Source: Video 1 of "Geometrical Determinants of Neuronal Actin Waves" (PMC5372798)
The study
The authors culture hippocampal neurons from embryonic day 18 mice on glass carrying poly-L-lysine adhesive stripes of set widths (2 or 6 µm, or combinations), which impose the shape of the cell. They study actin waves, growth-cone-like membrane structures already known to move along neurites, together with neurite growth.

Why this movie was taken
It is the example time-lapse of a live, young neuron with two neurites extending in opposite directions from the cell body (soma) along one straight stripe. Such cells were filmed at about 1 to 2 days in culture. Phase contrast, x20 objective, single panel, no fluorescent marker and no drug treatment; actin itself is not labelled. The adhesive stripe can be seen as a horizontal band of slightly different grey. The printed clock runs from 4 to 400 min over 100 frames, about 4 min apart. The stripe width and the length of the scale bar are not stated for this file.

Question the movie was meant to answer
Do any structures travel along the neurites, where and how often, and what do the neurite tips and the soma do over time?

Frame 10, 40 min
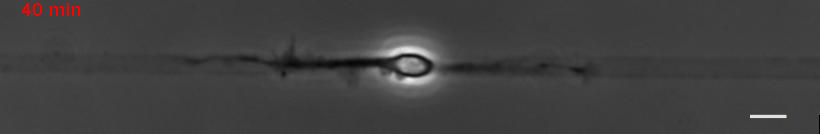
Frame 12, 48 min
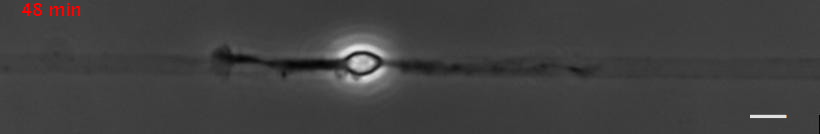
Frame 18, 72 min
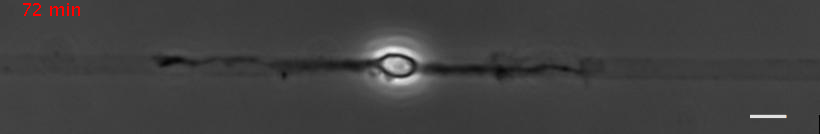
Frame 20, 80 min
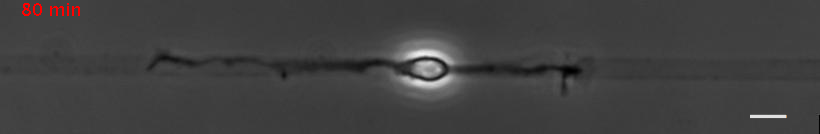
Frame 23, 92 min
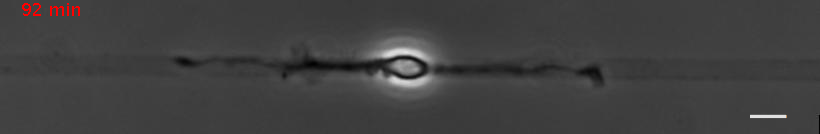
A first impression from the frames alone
The soma's swing decays one-sidedly before a large rebound. Seen: by eye from the contact sheets, successive soma swings are roughly 2.2, 1.9, 1.8, 1.8, 1.3, 1.1 and 0.3 soma lengths up to about 240 min. The turning points on B's side stay almost fixed (24, 80, 136, 216 min). Those on A's side march toward B (60, about 110, 172, 240 min). Waves keep arriving on A, yet each moves the soma less far toward A. The soma then overshoots far toward B by 308-320 min, and wave 10 brings it back more than three soma lengths by 400 min. Inference: a wave's pull is not fixed. A-side waves may have lost grip, met growing resistance from a longer and better anchored B, or carried less material, and this recovered after a long rest. The notes describe the swings but not the one-sided decay.

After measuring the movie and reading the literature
Waves move a neuron's body progressively more slowly
In one young neuron on a sticky line, travelling waves along both neurites shifted the cell body less far over about four hours; later waves moved it far again, but never as fast as at the start.

Not testable here: pull and drag were not measured, and there is only one cell. The cause therefore stays open.

The neuron lies on a straight adhesive stripe with one neurite to the left (A) and one to the right (B). Whenever a growth-cone-like wave runs along one neurite, the cell body moves that way. The first reader saw the swings shrink on one side only, followed by a large rebound.

Tracking in all 100 frames confirms the shrinking. Drift along the stripe is within about a pixel and the trackers agree. Swings run 82, 95, 81, 74, 75, 49, 44 and 19 px, then 71, 90 and a further 56. A-side turning points move 58 px towards B; B-side ones move 18 px towards A. Over all ten main swings, however, size shows no significant trend (rho -0.45, p 0.19).

'One-sided' does not hold. Peak soma speed falls for waves on both sides: A 5.2, 3.8, 2.6, 1.3, then 2.7 px/min; B 5.1, 4.7, 4.2, 2.2, 2.1. Ten swings against order give rho -0.84, p 0.002, although A alone is not significant and swings are not independent. B waves slow even when the soma passes the same place (6.3, 5.8, 5.2, 2.4 px/min).

Nor is there full recovery. The late swings are long but slow; no frame exceeds 3 px/min after 128 min. The drift to B begins before a B wave is visible, and the return spans two A events.

Proposed causes fare poorly. If A lost grip, its tip should slip more; it retracts less, 41, 24, 24, 0 px. A longer B fits A1-A4 but not A5. Visible wave size predicts neither distance nor speed. Rest before a wave does not predict distance. Against a general loss of contraction, B-tip retraction shows no fall. What remains is a slower whole-cell response, through weaker pull, more drag, ageing or light damage, or chance.

The paper almost certainly shows this cell in Fig 3A,B; its trace to 200 min already has the rising A-side troughs, without comment. The text describes wave-linked nucleokinesis but not its size, and Figs 1, 2, 4, S1, S3 and S4 do not plot soma motion. Related papers opened describe waves pulling tips or driving growth; the passages read do not report soma fading. This is a modest, unremarked feature of known behaviour in one cell, worth testing in the authors' other 6 µm cells.

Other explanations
1. Chance or ordinary variation between waves (about 25%). For: one cell, five waves per side, displacement trend absent over all ten. Against: speed trend, checks, chosen after looking.

2. Whole-cell ageing, growing soma or shaft adhesion, or light damage (not separable from my reading; it is one possible cause of it). For: speed never recovers. Against: waves and tip growth continue. Untested.

3. A longer or better-anchored B resists (about 12%). For: B length at A1-A4 launch 151, 173, 173, 202 px. Against: about 198 px at A5 launch, yet 90-93 px of movement, and B is later stretched to about 315 px; rho -0.67, p 0.22, n=5. Does not explain slowing of B waves.

4. Less material per wave (about 5% as sole cause). For: A4 is the smallest A wave (4,662 against 8,919, 11,884, 10,503, 9,363). Against: A3 is large; size against displacement rho 0.09, p 0.80; against speed rho 0.28, p 0.43, n=10.

5. A loses grip and its tip slips (about 3%). Against: A-tip retraction shrinks.

6. Recovery after long rest (about 5%). For: A5 follows the longest A gap (1 event). Against: gap against displacement rho -0.23, p 0.56, n=9; speed does not recover.

7. Drift or tracking error: excluded.

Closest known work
Nearest: PMC5372798 (source, opened). Same cell; soma swings plotted to 200 min and linked to wave tension. Left as new: the measured slowing of soma speed on both sides, and the 200-400 min stretch with far but slow movement.
PMC5741660 (opened, passages): waves pull the growth cone back 15-20 µm, myosin II inhibition abolishes it; no soma displacement per wave in the passages read.
PMC13538037 (opened, passages): soma-initiated actin-wave oscillator, neurite retraction with wave formation; argues against simple tug-of-war; no soma-swing amplitude in the passages read.
PMC4805541 (opened, passages): waves drive microtubule transport and bursts of extension that decay in about 30 min; no soma movement in the passages read.
PMC3310070 (opened, passages): tension balance and axon polarity on patterns; no soma swings in passages read.
PMC4079688 and PMC7490296 (search abstracts only): oscillating glioma cells on patterns; forces in neuronal migration.

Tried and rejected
Stage drift and tracker error: rejected. Wave size as sole cause and inter-wave gap: no correlation. A constant maximum B length at A-side turns: not robust to tip threshold, fails at 400 min. Recovery of the pull after rest: speed does not recover. Tip threshold 12 on B picks up background, so 16 and 22 were used. First tip tracks by connected components failed. A dark spot on A stays still for about 220 min while the soma swings, is dislodged as A4 passes, then moves about 40 px towards the soma at 240-320 min, with steps only weakly related to the soma's (r 0.39, p 0.29). It could be debris carried retrogradely, as the paper reports for beads, and is not used as evidence that A came unstuck. Its automated tracks after 240 min in checks were wrong. The soma shape measure in a check was unreliable. My first draft treated the displacement fade as two-sided on its own; B displacement really falls in only 1 of 3 steps, so that claim now rests on speed.

